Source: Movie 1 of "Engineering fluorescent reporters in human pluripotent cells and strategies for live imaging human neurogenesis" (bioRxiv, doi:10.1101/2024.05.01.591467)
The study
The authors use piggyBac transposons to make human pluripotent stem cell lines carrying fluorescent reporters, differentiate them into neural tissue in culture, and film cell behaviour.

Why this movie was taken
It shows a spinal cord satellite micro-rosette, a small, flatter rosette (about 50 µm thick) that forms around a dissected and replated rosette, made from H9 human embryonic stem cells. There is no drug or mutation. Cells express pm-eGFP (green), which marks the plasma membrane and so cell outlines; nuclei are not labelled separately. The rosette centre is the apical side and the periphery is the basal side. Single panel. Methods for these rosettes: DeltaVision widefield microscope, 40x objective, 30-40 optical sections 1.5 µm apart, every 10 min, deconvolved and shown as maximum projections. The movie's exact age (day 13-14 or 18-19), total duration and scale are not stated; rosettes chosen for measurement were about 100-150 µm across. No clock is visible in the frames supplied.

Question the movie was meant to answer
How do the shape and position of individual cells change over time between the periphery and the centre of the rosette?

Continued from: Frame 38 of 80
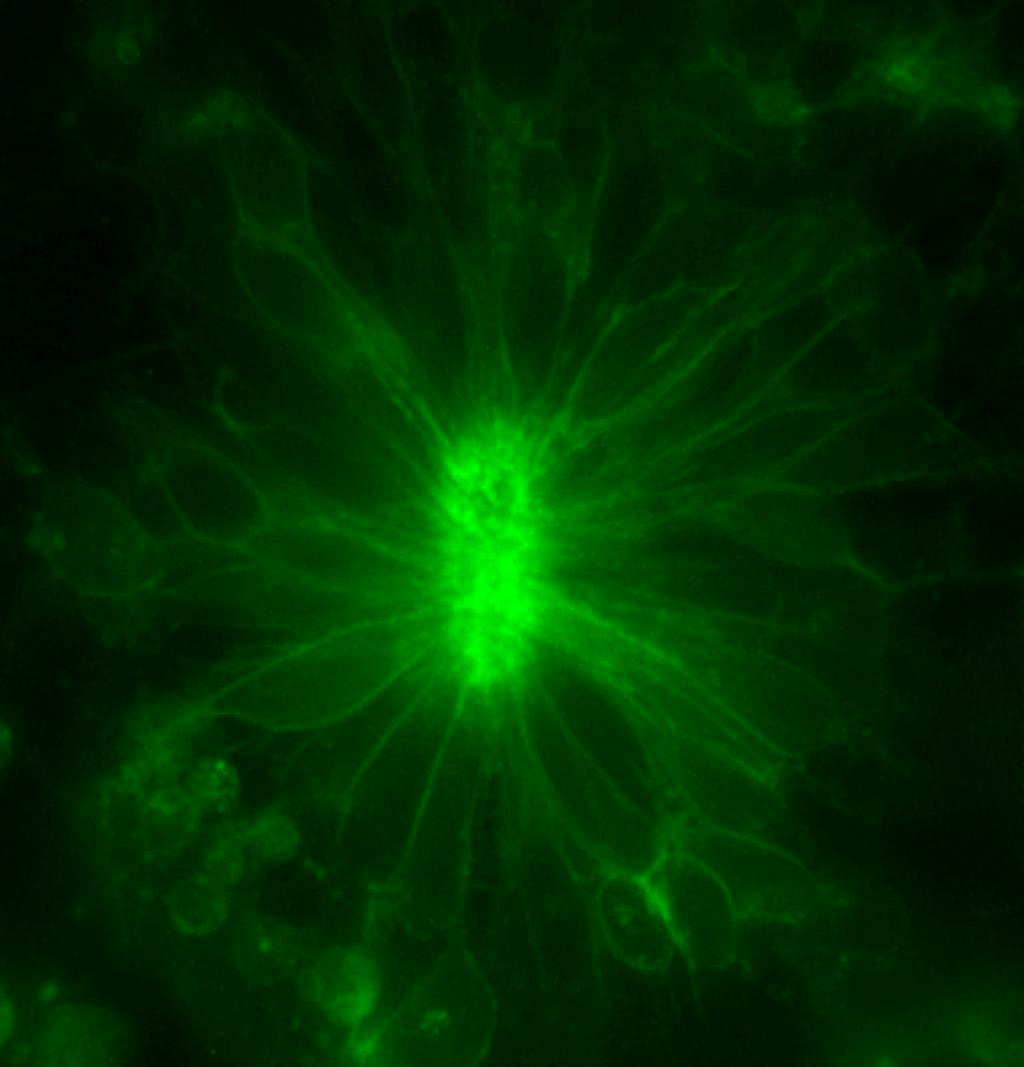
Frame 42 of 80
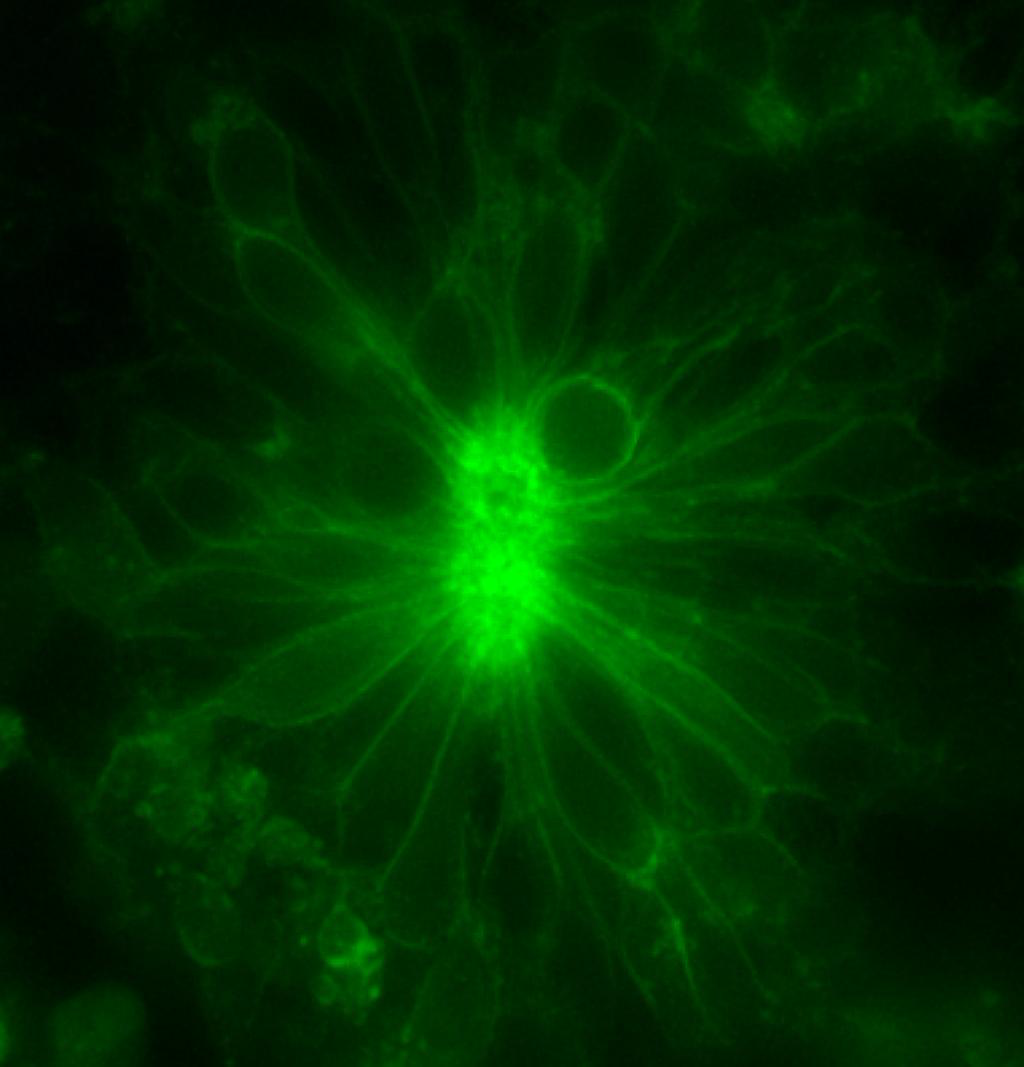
A third progenitor moves to the apical surface and rounds up for mitosis, quickly. At frames 37-39 its likely precursor is a broad, radially stretched flask whose apical tip draws close to the core, while ruffled pm-eGFP membrane collects along its basal part. At frame 40 the flask is replaced by a large oval pressed against the core, its basal pole more than a cell's width further in, and by frames 41-42 it is nearly circular. One step is coarse for tracing a single cell among overlapping neighbours, but the sequence repeats the first cell's. At frame 40, bright membrane caps the basal pole, where strands continue outward, then spreads into a more even rim. In human forebrain neuroepithelium the basal process thins and retracts as the cell rounds up (PMC5290330), and folded membrane could be taken up as cortical tension rises; neighbours pushed aside could also contribute. No furrow is visible yet.

The two basal daughters lose their round outlines by frame 39: one becomes indistinct, the other elongates. The membrane between them thins to a strand, consistent with respreading after division, though depth changes may contribute.

By frame 42, a dim rounded profile appears across the core, possibly another cell body arriving apically.

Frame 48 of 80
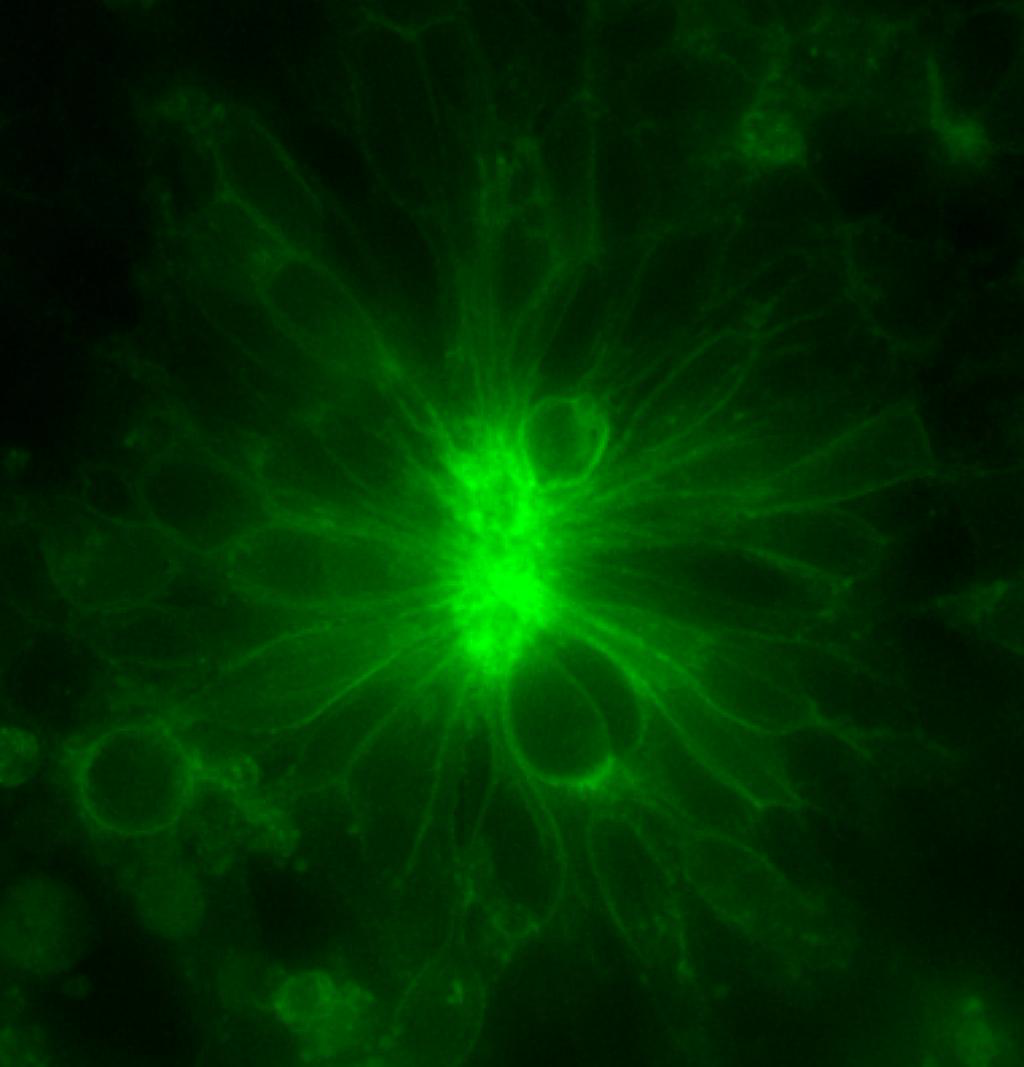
A fourth progenitor moves its cell body apically and rounds up beside the core, repeating the first and third cells' sequence. Its flask-shaped body keeps a broad basal end nearly in place through frame 46, begins to shorten at frame 47, and by frame 48 is a broad oval body against the endfeet. The membrane cap at its basal pole follows it inward, as expected if its cortex contracts and the basal side thins to a process. The late speed suggests mitotic rounding contributes as well as nuclear migration. The curved membrane crossing the broad outline at frame 48 is most likely its border with the next cell, whose separate, darker body already lay alongside, closer to the core, from frame 42; that neighbour is now squeezed into a crescent. Division is not yet shown.

The third progenitor stays round through frame 46, then abruptly shrinks at frame 47; by frame 48 a membrane arcs within its outline. It has probably divided, with daughters overlapping in depth.

Outside the rosette, another cell becomes a crisp circle by frame 46, a mitotic candidate. The dim profile across the core fades without rounding.

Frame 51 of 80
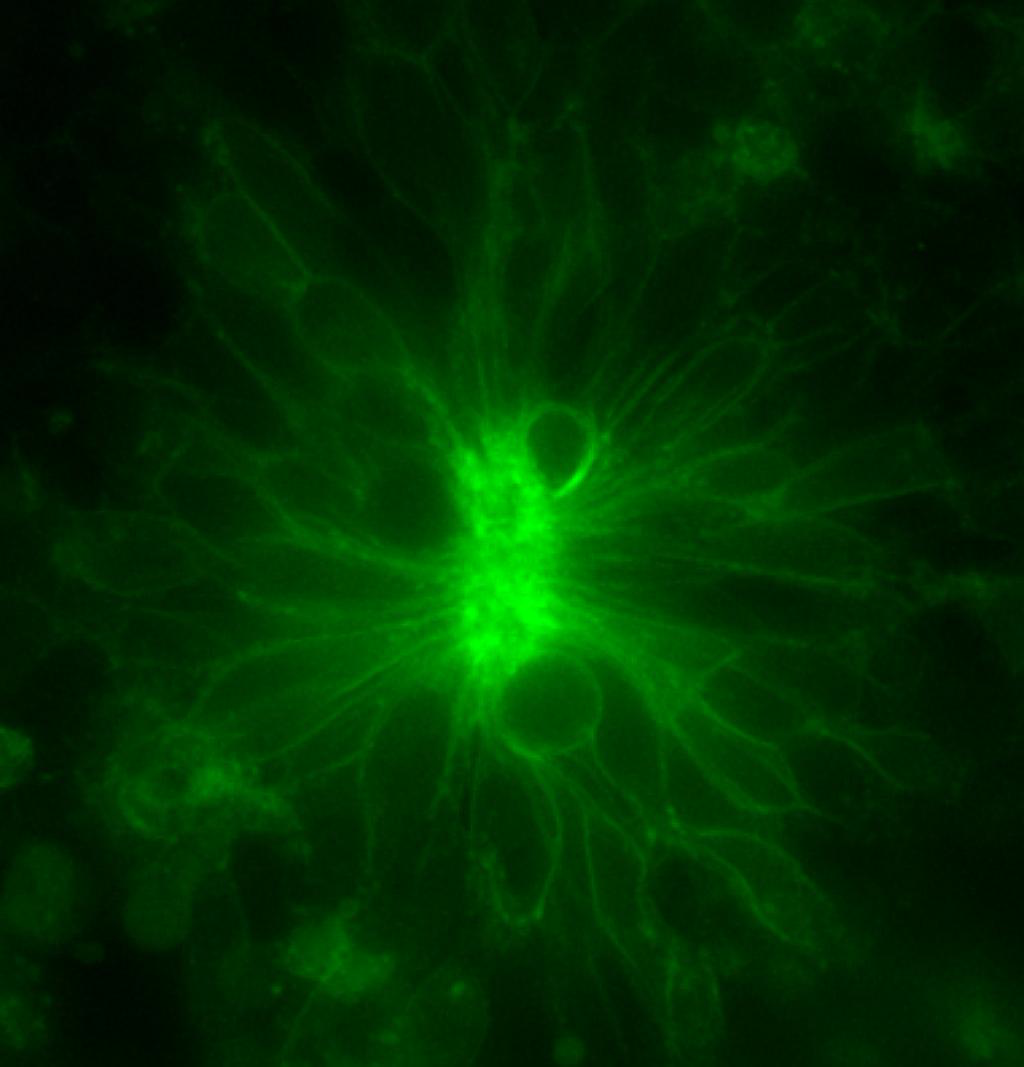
The fourth progenitor completes mitotic rounding at the apical surface, and in doing so reshapes its neighbour. Its radially stretched body becomes nearly a full circle by frames 50-51, still pressed against the endfeet. The neighbouring cell, whose body had lain beside the core, is bent into a narrow crescent around it at frames 48-50; by frame 51 it has lengthened, and its wide part lies beside and basal to the round cell. Mitotic rounding thus seems to push an interphase body away from the crowded apical zone. In mouse cortex, a rounding cell likewise presses neighbouring processes aside, and their recoil later helps move daughters basally (PMC5931692); here the force is inferred from shape alone. Fine strands run outward from the round cell's basal pole, perhaps including its thinned basal process, though neighbours' processes could look the same. No furrow is visible.

The third progenitor leaves a smaller, crisp oval beside the core, with bright membrane first clumped at its outer side and then spread as a crescent. This fits one daughter still round, with folded membrane or a sibling contact, but a second daughter is not resolved.

Outside the rosette, the mitotic candidate stays circular through frame 50, then abruptly becomes ragged and granular. Division or blebbing death could explain this.

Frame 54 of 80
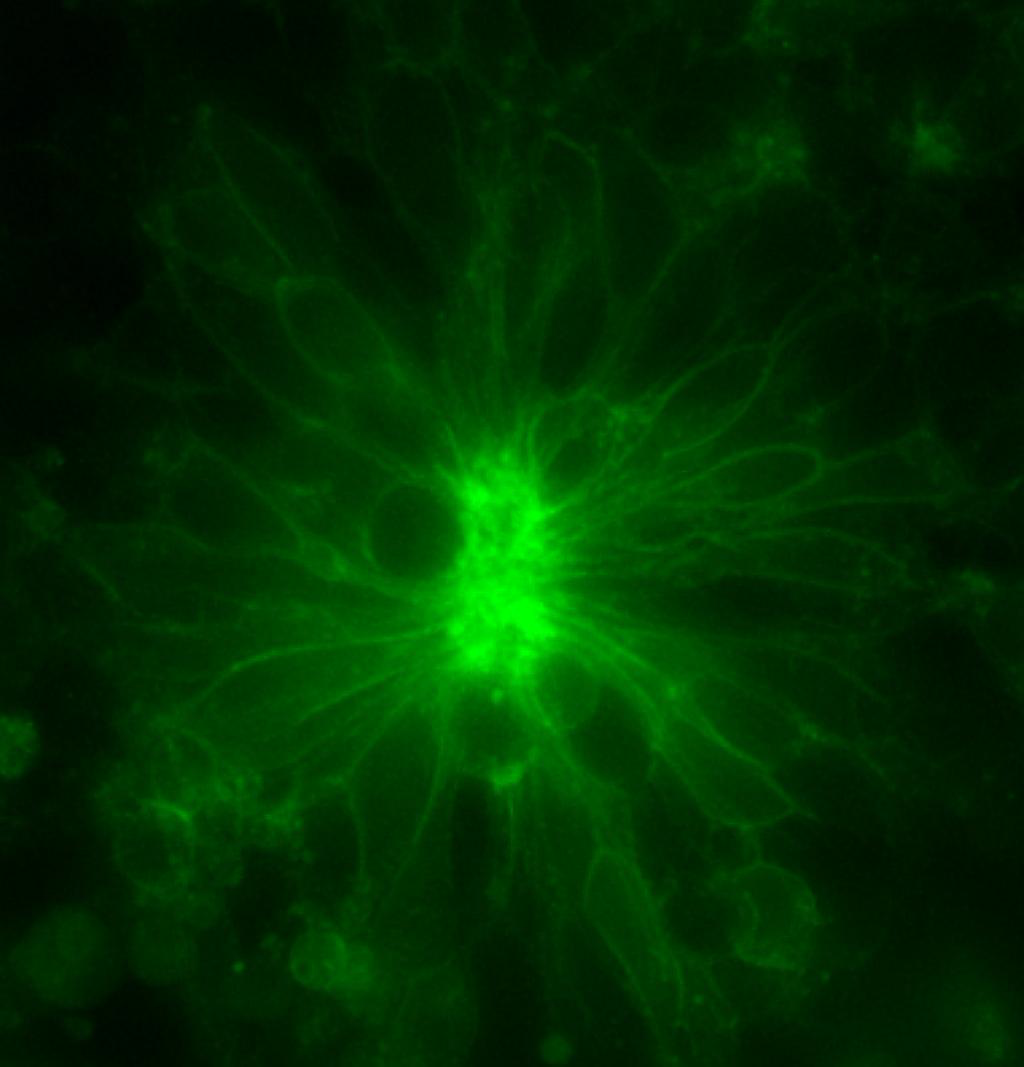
The fourth progenitor has probably divided: its full circle is lost by frame 52, and at frames 53-54 a round body about three-quarters as wide sits in its place, with a second, slightly broader one beside it against the core. No furrow is resolved.

The second body has two possible origins. At frame 52 a U-ended cell lies just basal to this spot; by frame 53 it is gone, and a bright pm-eGFP cap trailing strands lies nearly a cell's width closer to the core, at the basal pole of that second body. A fifth progenitor hauled inward, its basal side thinning into a process, would explain this. Yet the body is narrower than earlier mitotic cells and appears together with the first, so it could instead be the fourth cell's other daughter. The neighbour displaced by the fourth cell stays just basal to them.

On the core's opposite flank, another cell becomes a crisp circle by frame 52 and stays round, a likely mitosis. The third progenitor's presumed daughter dims and broadens by frame 54 but keeps an outline with clumped basal membrane.

Outside the rosette, the granular mitotic candidate is followed by one smaller, crisp round body at frames 52-53, and by two round outlines meeting at a bright membrane at frame 54, which favours division over death. A rounded body elsewhere at the basal periphery could be dividing or dying.

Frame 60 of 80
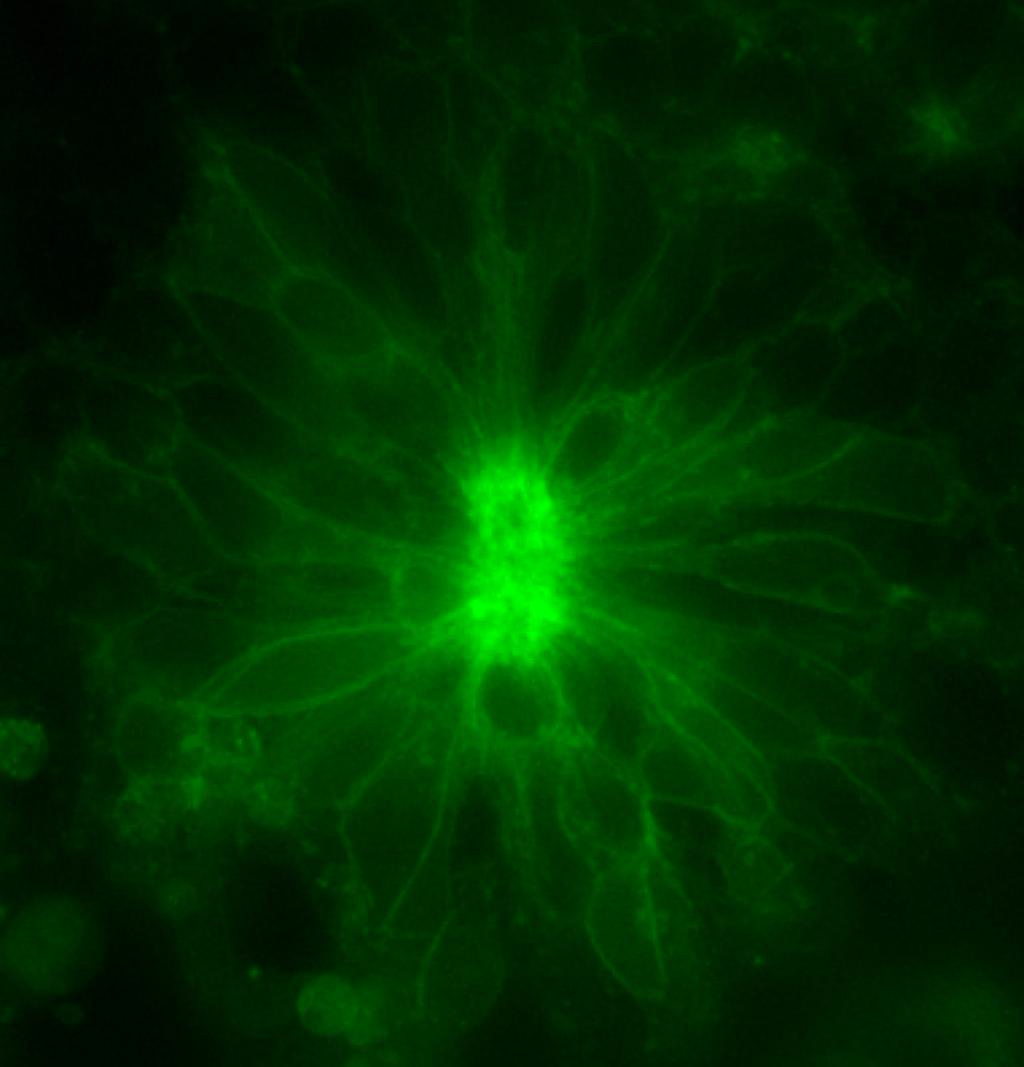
The two bodies at the end of the core stay rounded at the apical surface. The one with the basal pm-eGFP cap, either a fifth progenitor or the fourth cell's second daughter, draws the cap in and spreads it into an even rim by frame 58, as expected if folded membrane is taken up into a tense cortex. It never reaches the width of the earlier mitotic cells and is nearer two-thirds of it by frame 58, so full mitotic rounding is not shown. Its companion, the fourth cell's presumed daughter, keeps a dim, round outline until frame 59, then becomes harder to see. The displaced neighbour remains just basal to that daughter.

On the flank, the other mitotic candidate stays a full circle through about frame 55, flattens and shrinks at frames 56-57, and by frames 58-59 is a much smaller oval still touching the endfeet. That fits division with one daughter left in view; a rounded outline beyond the adjacent bundle of processes at frame 57 could be its sibling or a different cell.

At the basal periphery, the rounded cell turns ragged. A neighbouring round body sharpens at frame 57, then shifts inward; it may be a daughter, though a dark space already lay there. Of the dividing cell outside the rosette, one rounded outline dims while the other breaks into granules, so that one may be dying.

The third progenitor's presumed daughter keeps its small oval with clumped outer membrane, so it has not yet respread.

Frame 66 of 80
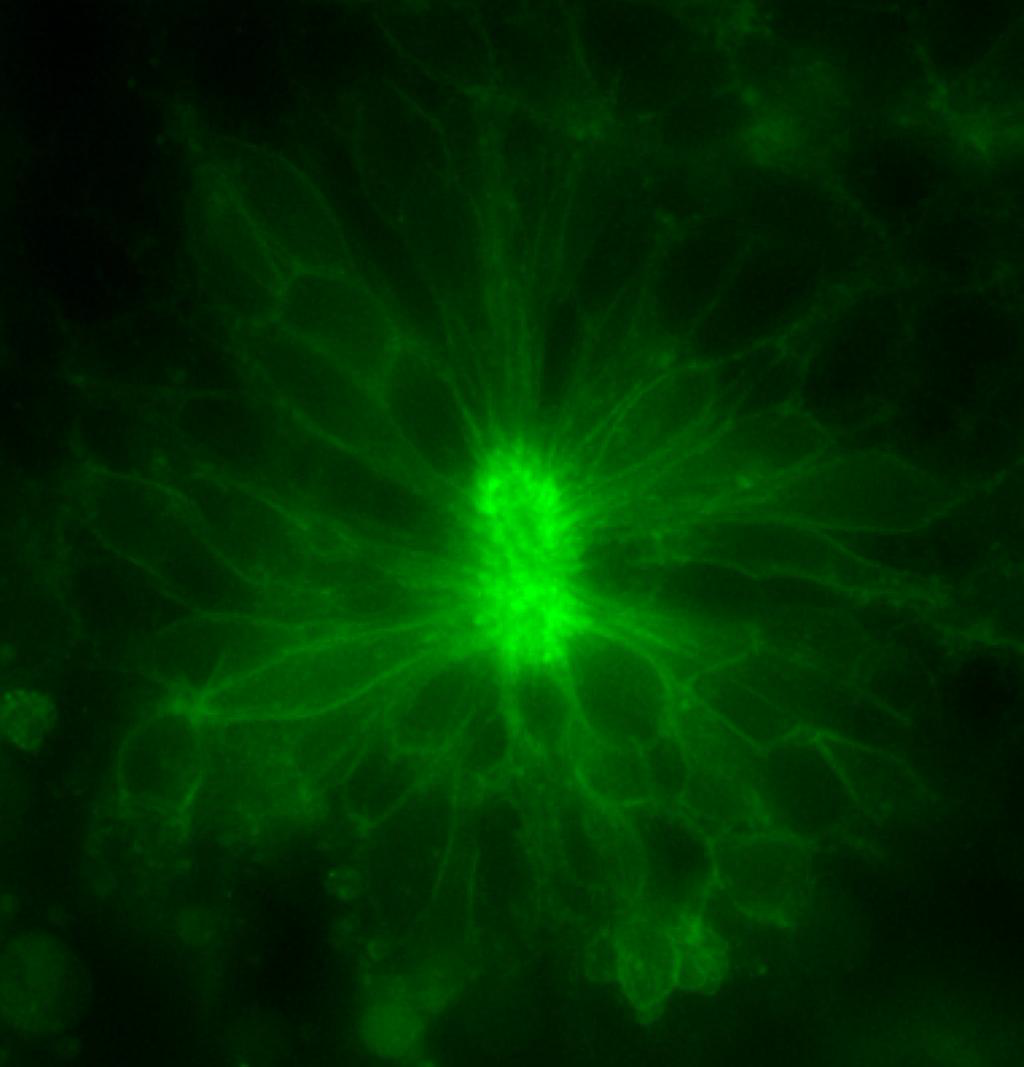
Cell bodies trade places at the apical end of the core. The capped body, a possible fifth progenitor, loses its roundness: at frame 61 its dark centre narrows beside the fading arc of the fourth cell's presumed daughter, and by frame 66 it is a narrow oval still touching the endfeet. If both are daughters they are elongating as cortical tension falls; if not, an unseen division or squeezing could explain the change. From frame 62 a larger oval fills the place of the faded daughter and broadens against the core. It is continuous with the region where the neighbour displaced by the fourth cell had lain, just basal to that daughter, and it is larger than a daughter, so the neighbour returning to the apical zone is the likeliest reading. Release of crowding could let it move, as could its own nuclear migration.

The third progenitor's presumed daughter finally respreads: its small oval stretches radially through frames 61-63, then merges into the slender outlines, as expected when neighbours squeeze a softening cell.

At the basal periphery, a long, pointed cell loses its smooth outline by frame 61, where a granular, lobed cluster appears and persists. Blebbing death is plausible, though a debris-laden neighbour moving over it cannot be excluded.

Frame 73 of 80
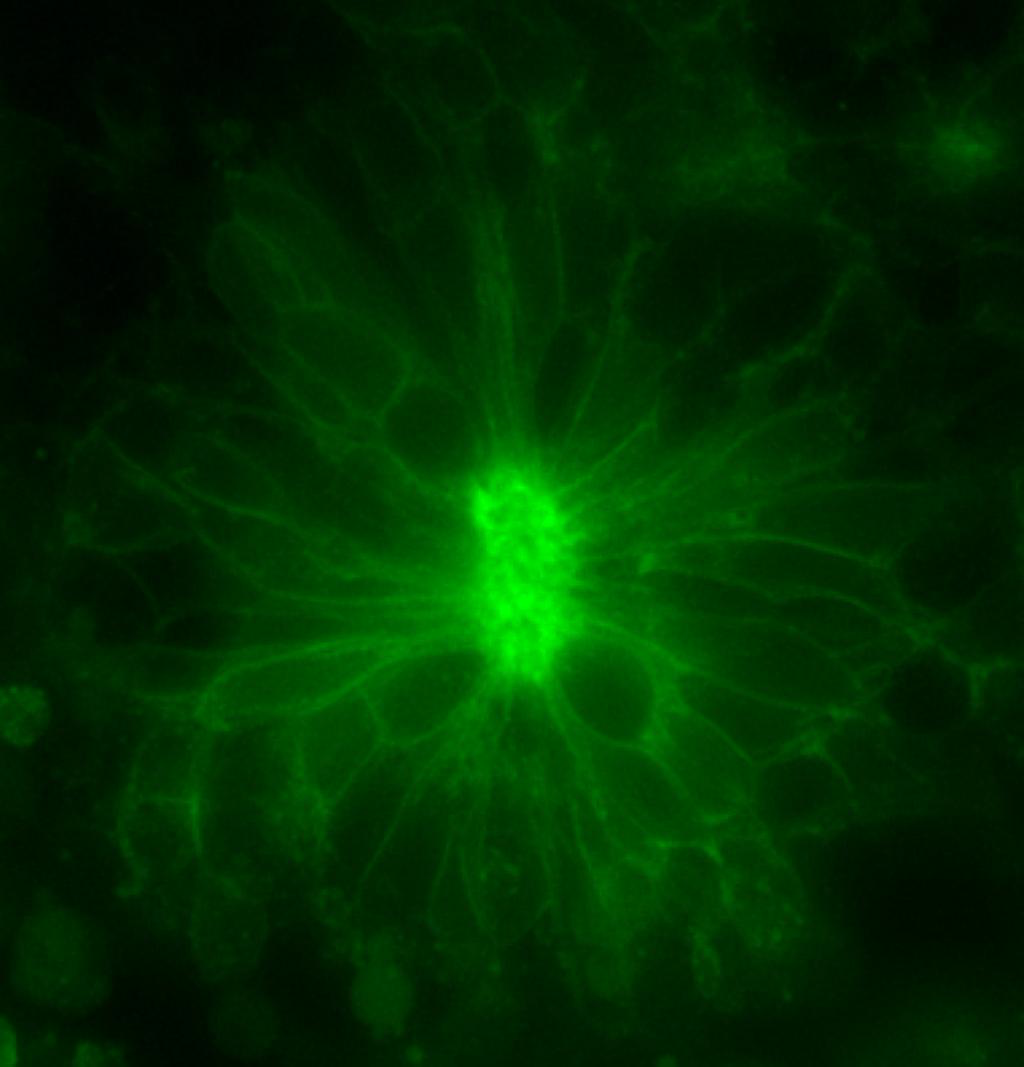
A sixth progenitor moves apically, rounds up for mitosis and probably divides. Its likely precursor is a long radial cell whose basal end stays far out through frame 66; at frame 67 the body is a broad oval reaching the core, its basal end about a cell's width further in, and by frame 68 it is a large round body against the endfeet. It is a crisp circle through frame 71, with neighbouring membranes pulled into a point at its basal side. At frame 72 only a much smaller body remains in its place, probably a daughter, and by frame 73 that is indistinct.

The next cell along the core pays for the space. Its radial body, already there by frame 64, is pressed into a crescent over the circle at frames 68-70, then becomes compact and round beside it at frames 71-73. This is the same neighbour throughout, not a daughter.

At the end of the core, the larger oval stays apical and becomes smoother and broader by frame 73, perhaps approaching mitosis. Across the tip, a second body appears basal to an existing oval at frame 66 and moves in beside it with a basal membrane cap at frames 67-68; it then fades into strands by frame 71. The basal notch between them is therefore two overlapping cells rather than a cleavage furrow. The granular peripheral cluster breaks up by frame 69, consistent with death or drift.

